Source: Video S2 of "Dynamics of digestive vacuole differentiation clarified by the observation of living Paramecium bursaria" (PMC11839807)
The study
The authors hold living Paramecium bursaria still between a glass slide and coverslip coated with the adhesive Cell-Tak, so that the digestive vacuoles (DVs) of one cell can be followed from one direction without fixation.

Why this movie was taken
It follows DVs in one living cell soon after feeding. The cell is alga-free (strain Yad1w, symbiotic Chlorella removed). It was mixed for 1.5 min with yeast boiled in the pH dye Congo Red, then washed. The dye is blue at pH 3 or lower, violet near pH 4 and red at pH 5 or higher, so the colour of yeast in a DV reports its pH. The glittering structures in the cytoplasm are crystals, abundant in alga-free cells. Single panel, colour differential interference contrast, 640 x 480. No clock or scale bar is printed; figure stills from it date to about 7 min after mixing, but frame interval and exact start are not given. The caption says the anterior was at the underside in the original video; whether this file keeps that orientation is unsure.

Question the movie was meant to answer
How do yeast-containing DVs behave inside a living cell over time, in position, shape and colour?

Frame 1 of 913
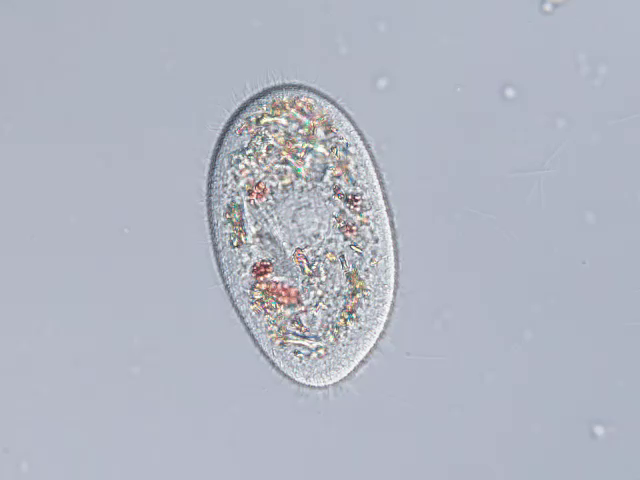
This alga-free *Paramecium bursaria* feeds by sweeping yeast down its ciliated oral groove to the cytopharynx, where membrane pinches off around the food as a digestive vacuole (DV). In *Paramecium* generally, acidosomes fuse with the new vacuole and acidify it, the vacuole shrinks, and lysosomes then deliver enzymes as the pH rises again. Cytoplasmic streaming carries the vacuoles around until undigested remains leave at the cytoproct. Because feeding lasted only 1.5 min, the DVs should be close in age, so Congo Red in the yeast can report how synchronously they acidify and recover while their positions and shapes are followed.

The cell is intact, its cilia still fringing the cortex, and it has already enclosed yeast in several separate DVs scattered around the endoplasm. Most show the dye's pH 5-or-higher form, which alone cannot distinguish vacuoles not yet acidified from those already recovering. A few look darker, perhaps nearer pH 4 or simply more densely packed. One large DV holds many loosely grouped yeast beside a compact, darker one, so the vacuoles already differ in load or stage. The smooth central region is probably the macronucleus, and the oblique striated band beside it probably oral apparatus. Crystals crowd both ends, and their interference colours could mimic dye. Streaming cannot be judged from one frame.

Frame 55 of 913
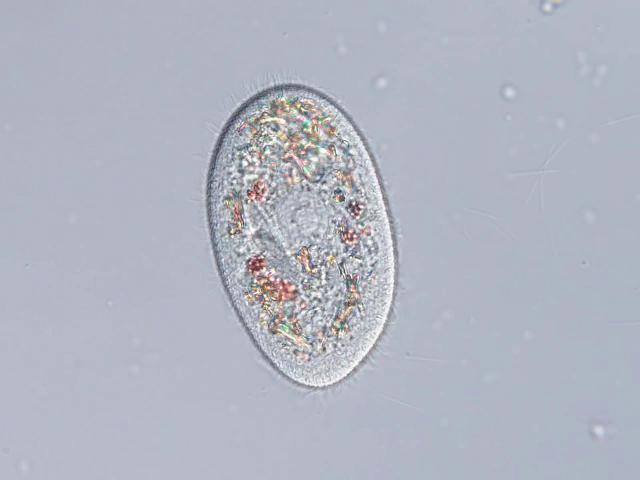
The endoplasm is streaming slowly past organelles that stay in place. The compact DV and its large neighbour, on the oral-band side, creep toward the end with the broadest crystal cloud, while two DVs across the macronucleus drift the opposite way. These opposed, steadily accumulating shifts, with the cell outline, macronucleus and oral band staying put, point to circulation rather than whole-cell movement and supply the streaming evidence the first frame could not. The DVs move less than one vacuole diameter, while crystals at both ends shift and reorient more conspicuously, so flow is probably uneven, or the DVs are partly restrained by crowding or cytoskeleton.

No DV clearly changes pH class: most still carry the dye's pH 5-or-higher form, and the darker one opposite the oral band stays dark. The large DV's yeast look slightly rearranged, but crystals overlap it, so I would not call that shrinkage or division. Transport is therefore visible here without a detectable step in acidification or recovery.

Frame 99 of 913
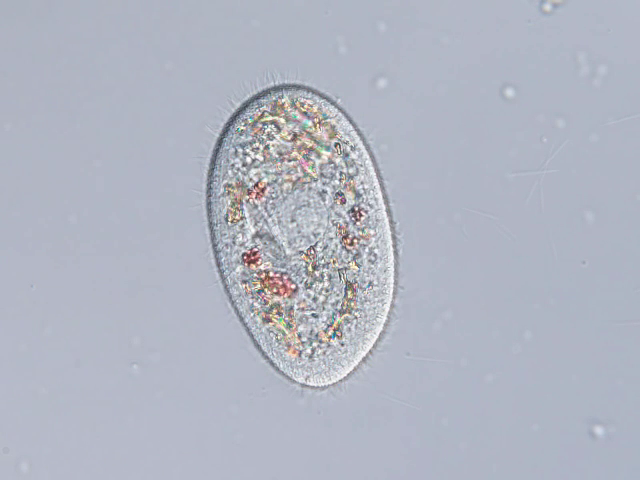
Cyclosis keeps circulating in the same sense but carries the vacuoles unequally. The compact DV advances steadily toward the broad crystal cloud and outward toward the cortex, while its large neighbour moves only about half as far, so the gap between them widens. Across the macronucleus, the dark DV and the one beside it creep the opposite way. The DV at the other end of the oral band hardly moves, although crystals nearby rearrange; it may sit in slack flow or be held by the cytoskeleton around the oral apparatus.

The large DV now appears as one oval packet of closely grouped yeast rather than the lobed cluster seen earlier. Rotation, a small focal change or displaced crystals could produce this, so it does not establish condensation by membrane and fluid removal. Its yeast remain in the pH 5-or-higher range. The dark DV keeps its violet shade, while the yeast of its companion shade a little toward violet. That would fit acidification of the companion, but crystals beside it and a small change in depth could contribute. Neighbouring DVs therefore still differ in dye state, with no clear transition yet.

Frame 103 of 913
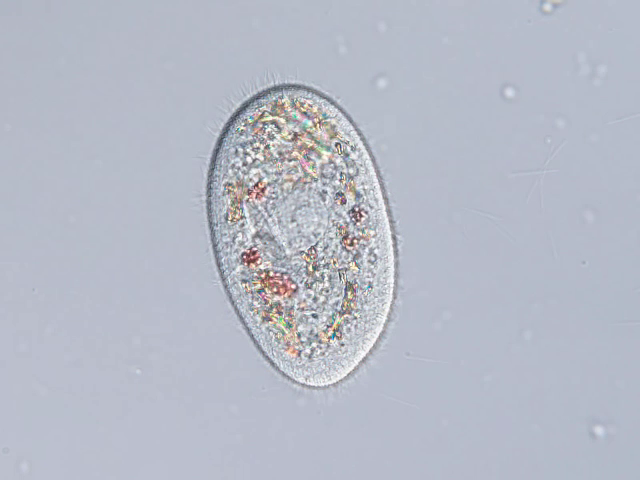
The cell shows no new step in DV transport or digestion over these few frames. The compact DV and its large neighbour keep their spacing beside the oral band, the DVs across the macronucleus hold their places, and only crystals around them shift slightly. Any streaming displacement is too small to measure here, which fits the slow drift seen earlier and does not mean cyclosis has stopped.

The large DV keeps its oval packet of yeast, so that shape is at least not a single-frame effect, though rotation or focus could still explain how it arose. Its yeast stay in the pH 5-or-higher form. The dark DV across the macronucleus keeps the same violet shade, and its companion stays between it and the redder vacuoles. The whole field is brightening slightly, so small differences in how dark the yeast look here say nothing about pH. The vacuoles probably still differ in stage or packing, but membrane fusion and proton transport cannot be seen directly here.

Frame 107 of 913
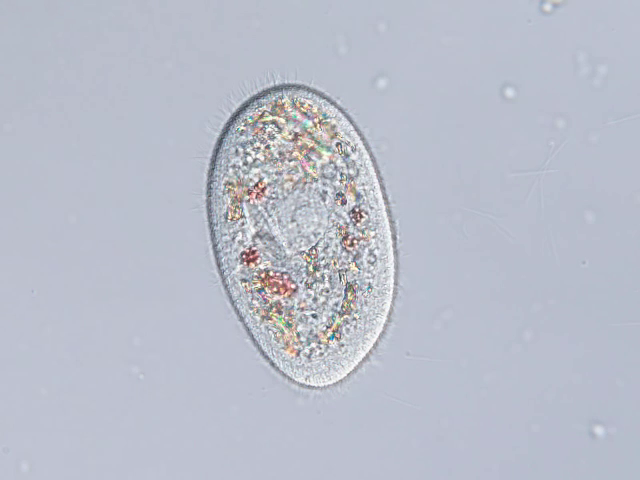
The cell still shows no resolvable step in digestion, and its DVs remain nearly stationary over these few frames. The compact DV and its large neighbour may edge together toward the adjacent cortex, but the shift is a small fraction of a vacuole diameter. The dark DV and its companion across the macronucleus, and the DV at the other end of the oral band, keep their places. This is compatible with slow, uneven cyclosis, though too brief to tell drift from restraint by surrounding cytoplasm.

The large DV's yeast still form one oval packet, and their slightly clearer look comes with a brightening of the whole field rather than a change in the vacuole. The persistence of the packet argues for a real grouping of the yeast, but not for membrane retrieval or shrinkage. No DV changes dye class: the large and compact ones stay at pH 5 or higher, and the dark one stays dark, so neither new acidification nor recovery is evident.

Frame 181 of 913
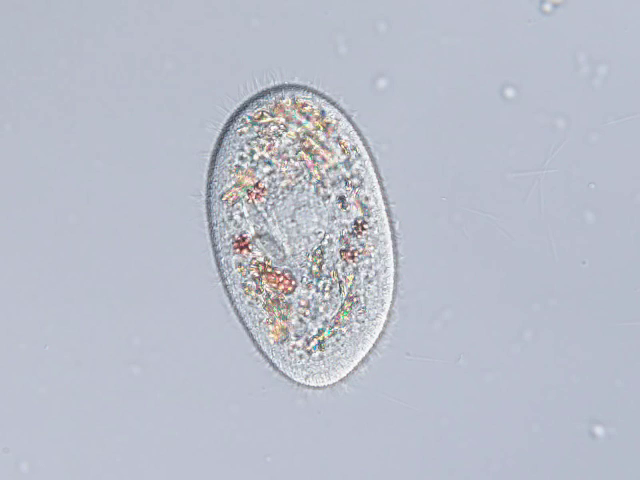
Cyclosis has carried the endoplasm far enough to show one circuit. The dark DV and its companion move together toward the narrower crystal-bearing end, crystals there sweep around the bend toward the oral side, and the compact DV advances up that side toward the broad crystal cloud, edging closer to the cortex. Each of these DVs moves steadily by somewhat less than its own diameter, while the macronucleus and oral band stay put.

The large DV creeps the same way as the compact DV but covers only about a quarter of its distance, so it is carried weakly rather than held outright. The DV at the other end of the oral band stays put, although adjacent crystals swing around it. Passive drift in one uniform flow would not part neighbours like this; drag from vacuole size, depth or local cytoskeletal tethering are possible reasons.

Crystals now crowd the large DV's edge, so its smaller visible area is not evidence of condensation. The compact DV looks a deeper shade, perhaps from yeast packing, rotation or focus, but not clearly at pH 4. No other DV clearly changes pH class.

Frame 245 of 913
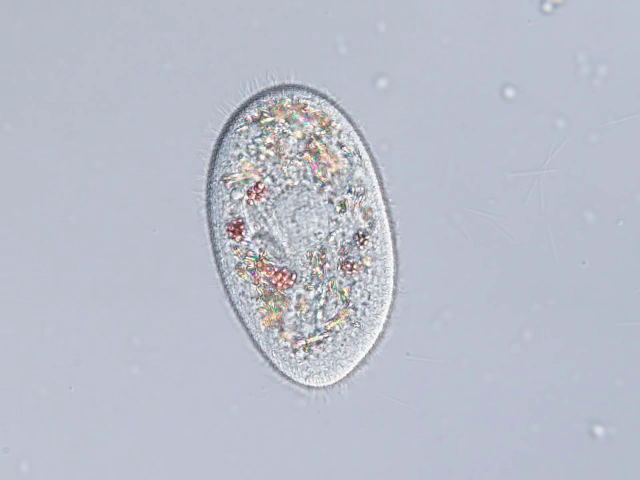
Cyclosis continues in the same circuit. The compact DV travels up the oral side and closer to the cortex, while the dark DV and its companion descend together across the macronucleus, each by less than its own diameter. The large DV and the DV at the other end of the oral band hardly move. Crystals at the narrower end keep turning toward the oral side, so the endoplasm around these two lagging vacuoles is still flowing. Their continued lag supports slack flow or local restraint, without showing which.

The companion's yeast become more violet over the interval, so this DV may be approaching pH 4 through proton delivery or acidosome fusion. The macronucleus also sharpens, however, and a focus shift could contribute to the darkening. The compact DV deepens but remains in the pH 5-or-higher class. The large DV's individual yeast become clearer, without convincing shrinkage. A clear, round vesicle-like body now shows beside the stationary oral-end DV; its identity is uncertain, and no fusion is visible.

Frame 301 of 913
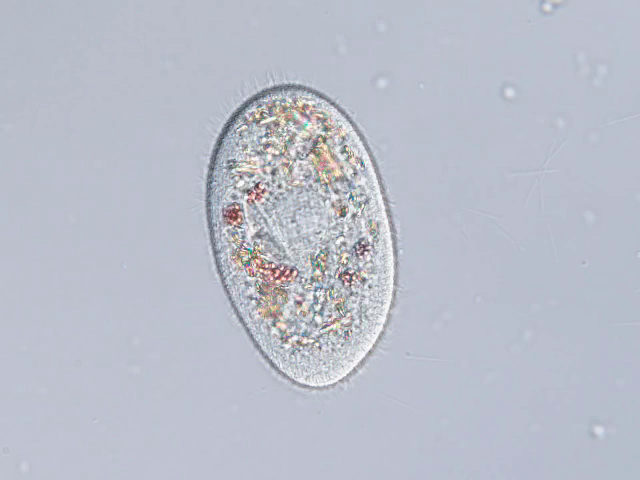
Cyclosis carries the compact DV most of its own diameter further up the oral side, leaving it about one diameter short of drawing level with the still-stationary DV at the oral band's end. Across the macronucleus, the dark DV and its companion descend together by a smaller amount. The crystal arc at the narrower end breaks up, so flow there is probably stirring the endoplasm.

The large DV gradually changes from a rounded cluster to a lengthened row of yeast while barely moving along the circuit. Its flexible membrane may be stretching under shear or squeezed by crowding, but rotation to an edge-on view, or a refocus, would look similar. This is not evidence of division or condensation.

Of the descending pair, the trailing DV stays violet throughout, consistent with about pH 4, and the leading one has darkened until the two are hardly distinguishable. The leader may therefore be acidifying toward the same stage as its partner, but its yeast also come into sharper view, so focus could account for part of the change. The other DVs remain at pH 5 or higher. The clear round body by the oral-end DV fades to a small bright spot; emptying, moving or defocusing cannot be separated.

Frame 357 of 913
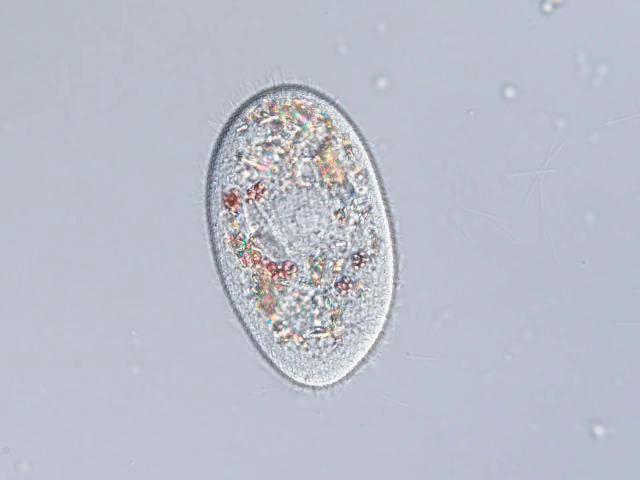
Cyclosis keeps carrying vacuoles around the circuit at an unhurried pace. The compact DV moves well over half its diameter along the oral-side cortex, drawing almost level with the still-stationary DV at the oral band's end, while the pair across the macronucleus descends together by about half a diameter. Crystals at the narrower end shift toward the oral side, closing the loop.

The large DV keeps its lengthened row of yeast and edges only slightly forward. Next to it, a crystal patch draws out along the stream, which makes local shear a more plausible cause of the elongation, though an edge-on view remains possible. Reddish points among the crystals ahead of it could be further yeast, but I cannot tell whether they belong to this DV.

The trailing DV of the pair keeps its violet shade, while its leader turns slightly redder, so the close match between them loosens a little. The shift is small enough for depth or focus to cause, and it does not show the leader recovering from acidification. The remaining DVs stay in the pH 5-or-higher class.

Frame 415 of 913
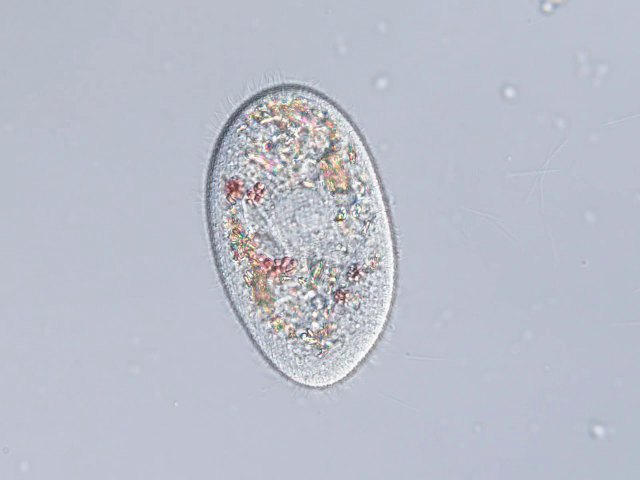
Cyclosis now brings the compact DV alongside, and just past, the DV at the oral band's end, after about half a diameter of steady travel up the cortex. The two almost touch, yet the oral-end DV does not move. Flow therefore probably runs faster beside the cortex than around the oral apparatus, or that DV is tethered there. The pair across the macronucleus descends by a similar distance, with the trailing DV slowly closing on its leader and curving inward toward the narrower end.

The trailing DV stays violet and its leader stays somewhat redder, so the two vacuoles probably remain at different stages near pH 4–5 although the same stream carries them. The large DV stays in place with its yeast at pH 5 or higher. Its row is exposed more fully as adjacent crystals shift, so its apparent broadening is not evidence of swelling.

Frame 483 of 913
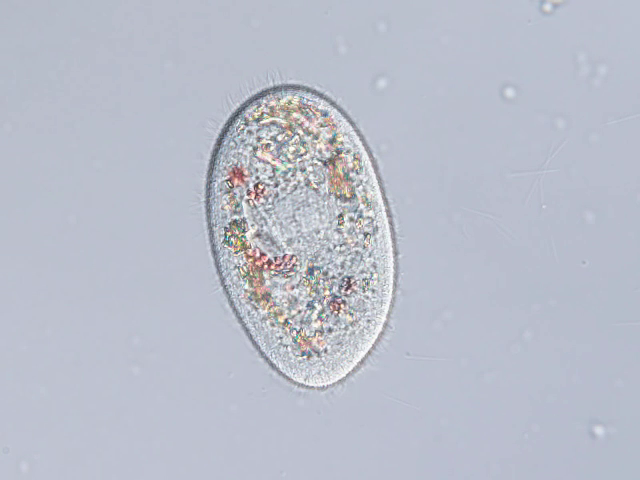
Cyclosis takes the compact DV past the DV at the oral band's end and on toward the broad crystal cloud, by roughly two-thirds of its diameter, while that neighbour again stays put. Passing so close without dragging it along strengthens the case for local tethering or slack flow around the oral apparatus. The pair across the macronucleus descends by a similar amount, and crystals at the narrower end string out up the oral side, so the circuit is still running.

The compact DV's yeast blur as it travels, probably because the stream also carries it in depth, so its paler look need not mean a pH change. The large DV shifts only slightly and keeps its lengthened row. The reddish yeast at its leading end now look continuous with the rest, so they probably belong to this DV. Beside it, crystals gather into a tight clump, perhaps crowding the same narrow passage.

The trailing DV of the pair stays more violet than its redder partner, and no DV clearly changes pH class.

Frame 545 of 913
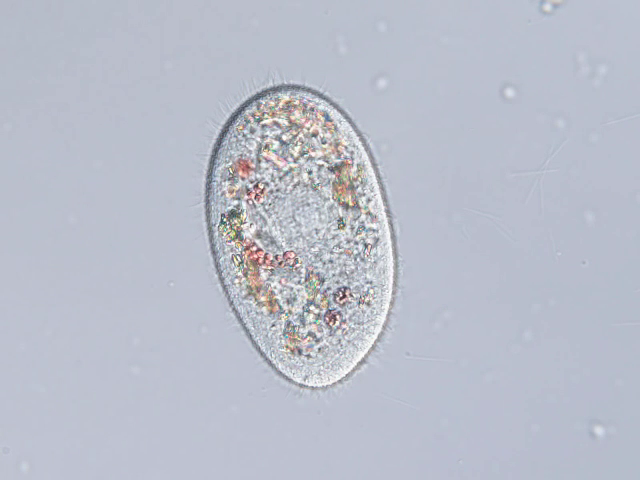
Cyclosis now begins to turn the compact DV around the broad-crystal end. Having passed the oral-end DV, it moves another half diameter or so toward the crystal cloud, but its path bends inward with the curve of the cortex. The oral-end DV still does not move. Across the macronucleus, the violet pair descends together by roughly half a diameter or slightly more, keeping its spacing, while crystals at the narrower end slide toward the oral side and the clump beside the large DV moves up the cortex.

The large DV's leading end edges along behind that clump while its other end lags, so its row bends and looks slightly more drawn out. Uneven flow pulling on a flexible vacuole is a plausible cause, but no division is visible.

The leading DV of the pair darkens toward violet and resembles its partner, perhaps acidifying toward pH 4. Both yeast packets also look rounder and sharper, so focus may contribute, as in the earlier convergence that reversed. The compact DV remains blurred, and the other DVs stay at pH 5 or higher.

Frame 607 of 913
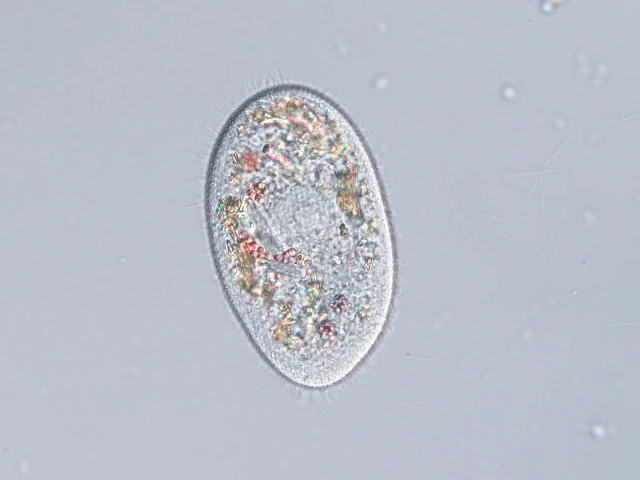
Cyclosis continues to turn the compact DV around the broad-crystal end: it travels a little under half its diameter, forward and inward from the cortex, while the oral-end DV still holds its place. Across the macronucleus, the leader of the descending pair moves about two-thirds of a diameter and slightly outpaces its partner. The crystal clump on the oral side advances up the cortex faster than either, so speed still depends on local position.

The large DV's yeast now sit mainly in two groups, joined only by a thin stretch where yeast line up in single file. Its leading end creeps after the clump while the other end barely moves, so uneven flow may be stretching a flexible vacuole into a neck. Without a visible membrane, constriction, yeast rearrangement and a middle portion lying out of focus cannot be separated, and no division is established.

The pair keeps nearly matching shades, the leader only slightly redder than its violet partner. The compact DV looks at its palest here, but its yeast are also at their most blurred, so the loss of depth in its shade probably reflects focus rather than pH. The compact and large DVs remain at pH 5 or higher.

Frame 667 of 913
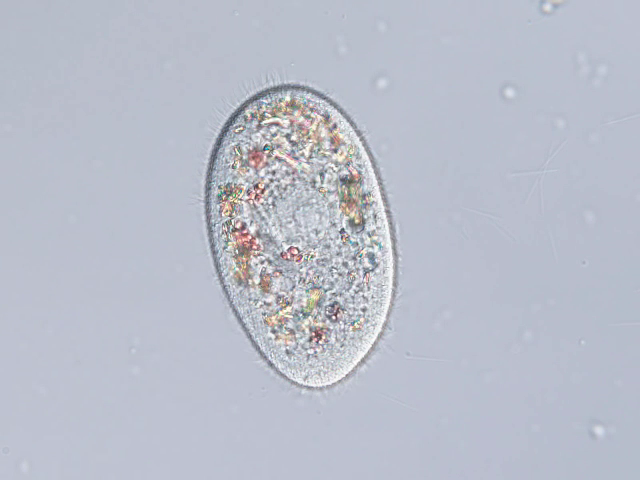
Cyclosis now pulls the large DV's two yeast groups apart. The leading group moves up the oral-side cortex behind the crystal clump, while the other stays beside the oral band and draws into a tight, rounded cluster. The last yeast in the thin stretch between them leaves with the leading group, and the stretch then holds none. A single-file bridge that thins and then parts makes stretching and pinching of the vacuole, probably by uneven flow, more plausible than before. An unseen membrane neck could still join the groups, or they may have been two neighbouring DVs all along, so scission is not established.

The compact DV continues inward around the broad-crystal end by a little under half its diameter, and the oral-end DV still holds its place. Across the macronucleus, the pair keeps descending by about half a diameter, its leader now bending toward the oral side as the circuit turns at the narrower end.

The leader is redder than its violet partner, and both yeast groups stay in the pH 5-or-higher class. The apparent separation therefore occurs without a visible pH step.

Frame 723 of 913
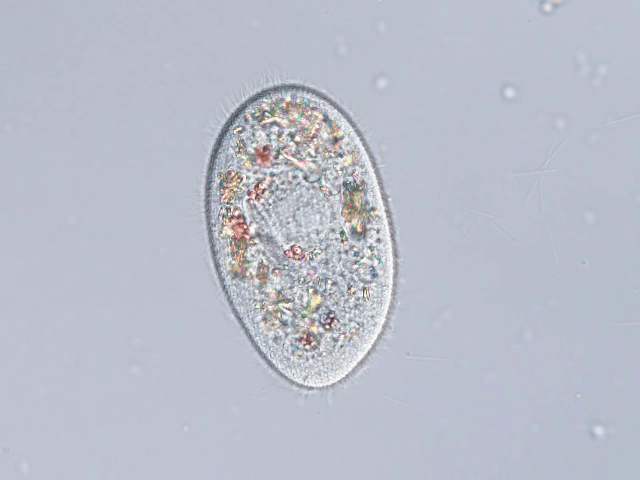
Cyclosis carries the large DV's two yeast groups further apart. The leading group advances up the oral-side cortex by well over half its width, behind the crystal clump, while the other stays at the near end of the oral band as a compact cluster. The widening gap contains no yeast and now exposes the oral apparatus. Since the groups move independently, a shared vacuole looks less likely, although a thin membrane neck would be hard to see. Scission and the parting of two adjacent DVs remain alternatives.

A single reddish body the size of one yeast drifts slowly through the endoplasm below the stationary cluster, apart from every DV. It may be one yeast in its own small vacuole. In *P. bursaria*, yeast can bud from DVs one cell at a time [PMC11678095], but no such budding is visible here.

The stationary cluster and the oral-end DV now occupy opposite ends of the band, which fits sheltered flow or tethering around the oral apparatus. Across the macronucleus, the pair's leader turns toward the oral side, moving about two-thirds of its diameter, and its partner descends behind it. The compact DV creeps inward more slowly. The leader stays redder than its violet partner; the other DVs remain at pH 5 or higher.

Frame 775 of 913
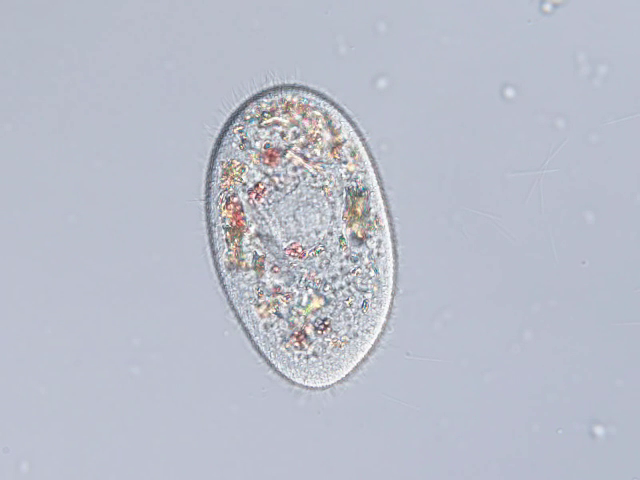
Cyclosis carries the large DV's leading yeast group up the oral-side cortex by over half its width, while the other group stays at the near end of the oral band. The gap widens with no yeast or visible strand across it, and the group left behind, until now a loose knot of separate yeast, settles into an oval packet with a smooth outline. The two probably now move as separate vacuoles, though whether they began as one remains open. The leading group lengthens along the cortex, perhaps squeezed between cortex and oral apparatus or sheared by faster cortical flow; rotation could look similar. Crystals ahead of and behind it travel the same way.

At the narrower end, the violet pair rounds the bend: the leader moves almost straight across toward the oral side, no longer descending, and its partner follows inward. The compact DV creeps further inward around the opposite end, and the oral-end DV stays put.

The leader looks a little darker and less crisp among crystals, so acidification cannot be inferred. The partner stays violet, and the other DVs remain at pH 5 or higher.

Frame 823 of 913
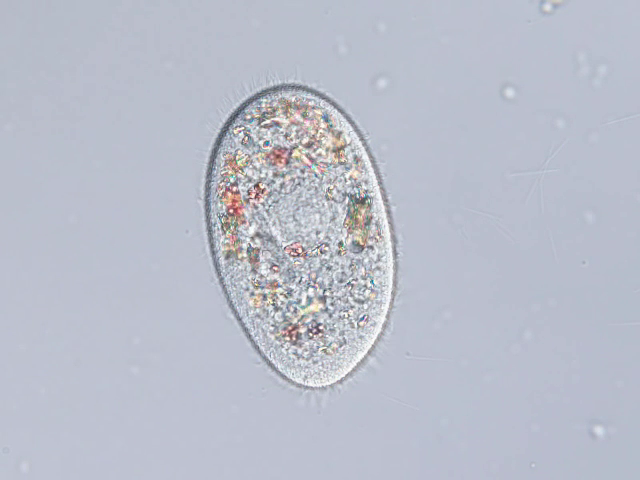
Cyclosis now takes vacuoles around both bends of the circuit at once. At the broad-crystal end the compact DV moves straight across, away from the oral side, by about a third of its diameter. At the narrower end the violet pair's leader moves a similar distance toward the oral side and begins to rise, while its partner follows inward. These opposed turns, with crystals opposite the oral band still descending, show that yeast-bearing DVs as well as crystals follow the closed path.

The large DV's leading group keeps creeping up the oral-side cortex between crystals moving the same way. It stays lengthened but does not visibly lengthen further. The group it left behind and the oral-end DV remain beside the oral band, so the contrast between moving and sheltered or tethered vacuoles persists.

The partner stays violet, consistent with about pH 4. The leader remains redder but blurred among crystals, and no DV shows a convincing pH step.

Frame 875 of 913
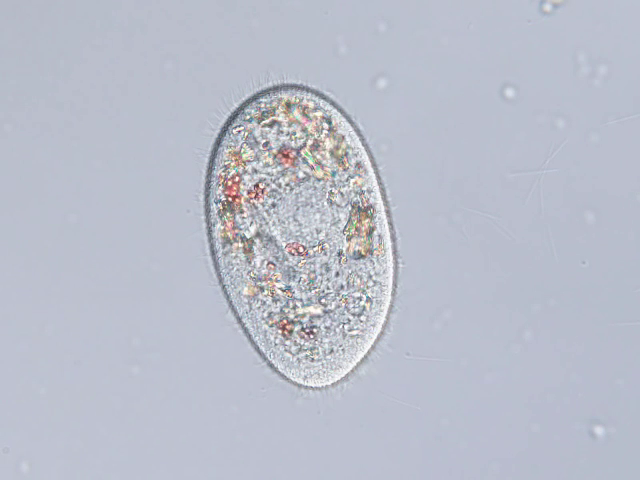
Cyclosis now takes the large DV's leading group past the same point the compact DV passed earlier. The group moves up the oral-side cortex by roughly half its length, drawing level with the oral-end DV, which again stays put. This repeat suggests a lasting difference between a moving lane beside the cortex and sheltered or tethered endoplasm by the oral apparatus. The group does not lengthen further, so whatever stretched it has probably eased.

The compact DV crosses further from the oral side by a little under half its diameter, and crystals opposite the oral band descend. Among them a clear, round vesicle slightly wider than a DV descends too, with crystals at its rim, so the stream carries vacuoles without visible food as well. At the narrower end, the leader rises toward the oral side while its partner crosses behind it. The group left at the oral band keeps its place and its oval outline, consistent with a separate vacuole.

The leader turns somewhat redder while the partner stays violet. The leader may be approaching pH 5 or higher, but crystals lie close to it and its shade has wavered before, so recovery is not established.

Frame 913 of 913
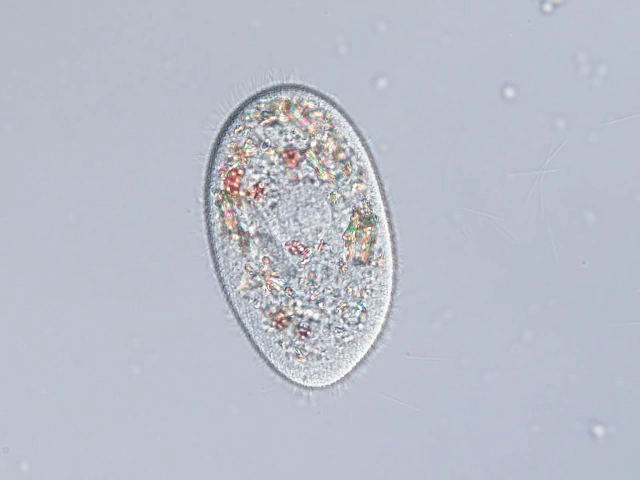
Cyclosis is still running as the movie ends. The large DV's leading group moves up the oral-side cortex by about a third of its length and edges past the oral-end DV, which again stays put. Its yeast now sit in a slightly shorter, broader cluster, as if the vacuole relaxes once beyond the oral apparatus, though rotation could look the same. The compact DV creeps inward by about a third of its diameter, the pair's leader climbs toward the oral side ahead of its partner, and the group left at the oral band stays in place.

The partner keeps its violet shade and the leader stays redder, so their difference in dye state persists to the end. Opposite the oral band, the clear round vesicle keeps descending with the crystals toward the narrower end. Because it travels with the stream, it is unlikely to be a contractile vacuole, which in *Paramecium* sits at a fixed cortical pore; a vacuole without visible food is a better guess.

Over the movie, DVs from one brief feeding travel and deform unequally and differ in dye state, without a convincing pH transition.

